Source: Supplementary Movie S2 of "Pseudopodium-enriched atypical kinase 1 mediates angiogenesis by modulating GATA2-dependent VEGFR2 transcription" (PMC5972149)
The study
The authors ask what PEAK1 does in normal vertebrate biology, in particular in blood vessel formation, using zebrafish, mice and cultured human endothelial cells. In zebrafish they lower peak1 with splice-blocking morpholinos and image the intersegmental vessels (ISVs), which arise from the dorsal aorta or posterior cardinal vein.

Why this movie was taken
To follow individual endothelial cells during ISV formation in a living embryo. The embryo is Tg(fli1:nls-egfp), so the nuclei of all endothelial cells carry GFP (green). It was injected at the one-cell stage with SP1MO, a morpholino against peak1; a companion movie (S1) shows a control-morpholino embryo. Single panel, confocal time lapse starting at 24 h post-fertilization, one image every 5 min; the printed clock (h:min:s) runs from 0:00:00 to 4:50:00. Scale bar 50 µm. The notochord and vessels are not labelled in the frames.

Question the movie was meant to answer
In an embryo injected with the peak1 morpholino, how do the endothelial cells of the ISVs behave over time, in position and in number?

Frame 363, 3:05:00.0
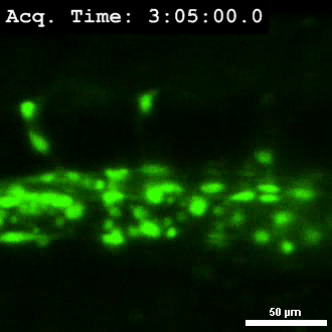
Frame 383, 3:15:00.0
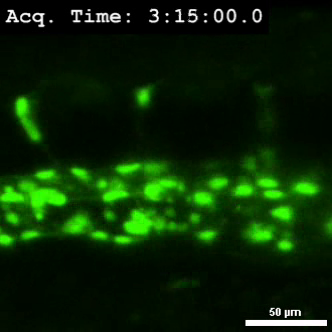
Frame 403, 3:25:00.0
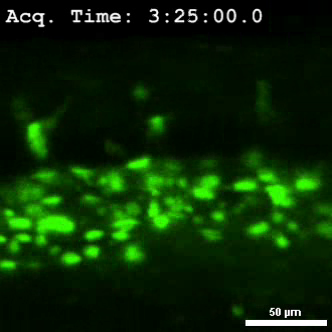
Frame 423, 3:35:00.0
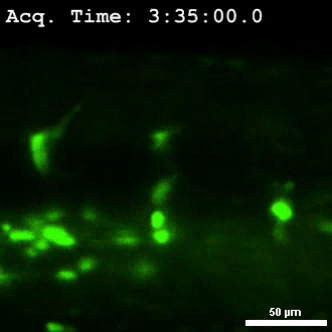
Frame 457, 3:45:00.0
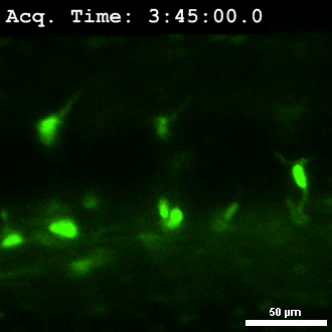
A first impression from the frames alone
Leading nuclei collect at one common level, possibly at the horizontal myoseptum. The sprouts start at different heights, yet the three leading nuclei end at similar heights, about 45-60 µm above the axial roof. The two-cell sprout bends: its lower limb slants one way and the leader's protrusion slants the other, with the nucleus at the corner. The middle leader's protrusion slants the same way. Somite boundaries are chevron-shaped, and stalled ISVs in other zebrafish perturbations often stop near the horizontal myoseptum. The leaders may therefore be held at a tissue checkpoint where the path turns, which is more specific than being uniformly slow. The myoseptum is not visible here.

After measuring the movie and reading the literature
Two vessel-sprout leaders linger by the notochord's top
In one fish embryo with reduced peak1, two of three leading vessel-cell nuclei stay close to the upper edge of the notochord, where sprouts normally bend, while the third nucleus said to join them is a different, out-of-focus one; the original paper already shows leaders stuck around the notochord.

What cannot be tested comes first. No frame marks the horizontal myoseptum, the control movie's background is clipped so its notochord edge is not measurable, and there is one embryo per condition. A peak1-dependent checkpoint at the myoseptum is therefore untested.

The reader saw three leading nuclei converge on one level. I find 2 of 3 at a common level and 0 of 3 converging. The left and middle leaders start at 22 and 24 µm above the axial roof and end at 47 and 55 µm, so they begin together. The movie contains a landmark: the dark band the authors label notochord in Fig. 2a. The left leader stays within about 3 µm of its upper edge until some 220 min and ends about 10 µm above; the middle one is mostly 4-11 µm above from 40 min on, with an edge uncertainty of about 4 µm. The level is the dorsal notochord edge. The myoseptum should lie lower, near mid-notochord (inference).

The third leader, the only one that starts clearly lower, does not rise. At frame 361 the projection changes and it drops out. A bright nucleus then reappears low, while a faint one occupies the upper level of the same column at 7 of 7 time points. The final "third leader" is that faint nucleus; its vessel cannot be identified.

Some measurements speak against my reading. Against the notochord edge the two leaders move only 1.7 and 1.0 µm/h, and the middle one falls for a time. The left one has a flat stretch of about 90 min against the roof. Part of the late gain over the roof is growth of the measured band. Near-holding at this edge remains possible. Nor were morphant leaders slower than control leaders in the first 2.5 h.

The control speaks against specificity: its sprouts bend alike, and 1 of 2 trackable leaders waits at the bend for 2.5 h before it leaves view, while the other moves on. Fig. 2a controls also keep nuclei at the turn.

The source paper already states severely impaired migration around the notochord and draws it; its supplementary Figs S2 and S3 add nothing on level. The nearest other paper reports UXT-morphant tip cells that do not pass the myoseptum.

I conclude: two leaders near the normal turning point of the path, and an apparent three-sprout alignment created by a projection change. The deciding test is velocity against distance from the marked notochord edge and myoseptum, in many sprouts of both groups.

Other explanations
(a) Checkpoint arrest at the horizontal myoseptum, as proposed: about 10%. For: L plateau; small slopes against the notochord edge; UXT morphant tip cells do not pass the myoseptum. Against: level is the dorsal notochord edge, the right leader is well below it, L moves from about +2 to about +9 µm at the end, and one control leader waits too.
(b) Morphant-specific near-holding at the dorsal notochord edge, not the myoseptum: about 20%. For: slopes 1.0-1.7 µm/h. Against: the same wait in 1 of 2 control leaders; n = 2.
(c) Uniform slowing, no preferred level: not separable here. For: Fig. 2a morphant leaders lie at and within the notochord. Against: no slowing compared with control in the first 2.5 h; L's plateau.
(d) The faint right nucleus is the old right leader moved up: below 5%, since both are seen together. Contralateral vessel or deeper cell of the same sprout: cannot tell.
(e) The bright right cell is not an ISV endothelial cell: about 20%; it is saturated, changes shape and is gone after about 260 min. Then the right sprout has no trackable leader for the first 3 h, and the convergence still fails.

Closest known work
Nearest: PMC4325377 (UXT; passages opened): time-lapse of UXT morphants; tip cells "did not migrate further over the horizontal myoseptum"; ISVs about half length. Same kind of claim; different gene.
PMC5972149 (source; opened): same movie; impaired migration around the notochord, leaders drawn against its edge; no checkpoint claim.
PMC8412281 (Sema3fb; passages opened): the lead cell normally divides on reaching the myoseptum and one daughter goes on; mutants stall; speed and distance from the aorta plotted, myoseptum marked.
PMC4854392 (PTEN; passages opened): ISVs stall "somewhere along the way", not at one level.
PMC2892519, PMC4971630 (passages opened): ISV or parachordal defects; no arrest level found.
Left as new: only that the apparent three-sprout alignment in this movie depends on a projection change, a remark about the movie rather than biology.

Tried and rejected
Band edges from broad columns were unstable; local columns beside each leader were used and tested at three thresholds. Roof automation for the right sprout: rejected, bright neighbours. Notochord edge in the control: not measurable, background clipped to 0; a thin axial nucleus served as landmark, tested at 10, 15 and 20 degree tilt. My earlier statement that both leaders clearly advance by 10-15 µm late was weakened: part of it is growth of the measured band. My earlier statement of slow progress throughout was withdrawn for the first 2.5 h, where control leaders are no faster. Repeated and blended frames checked.

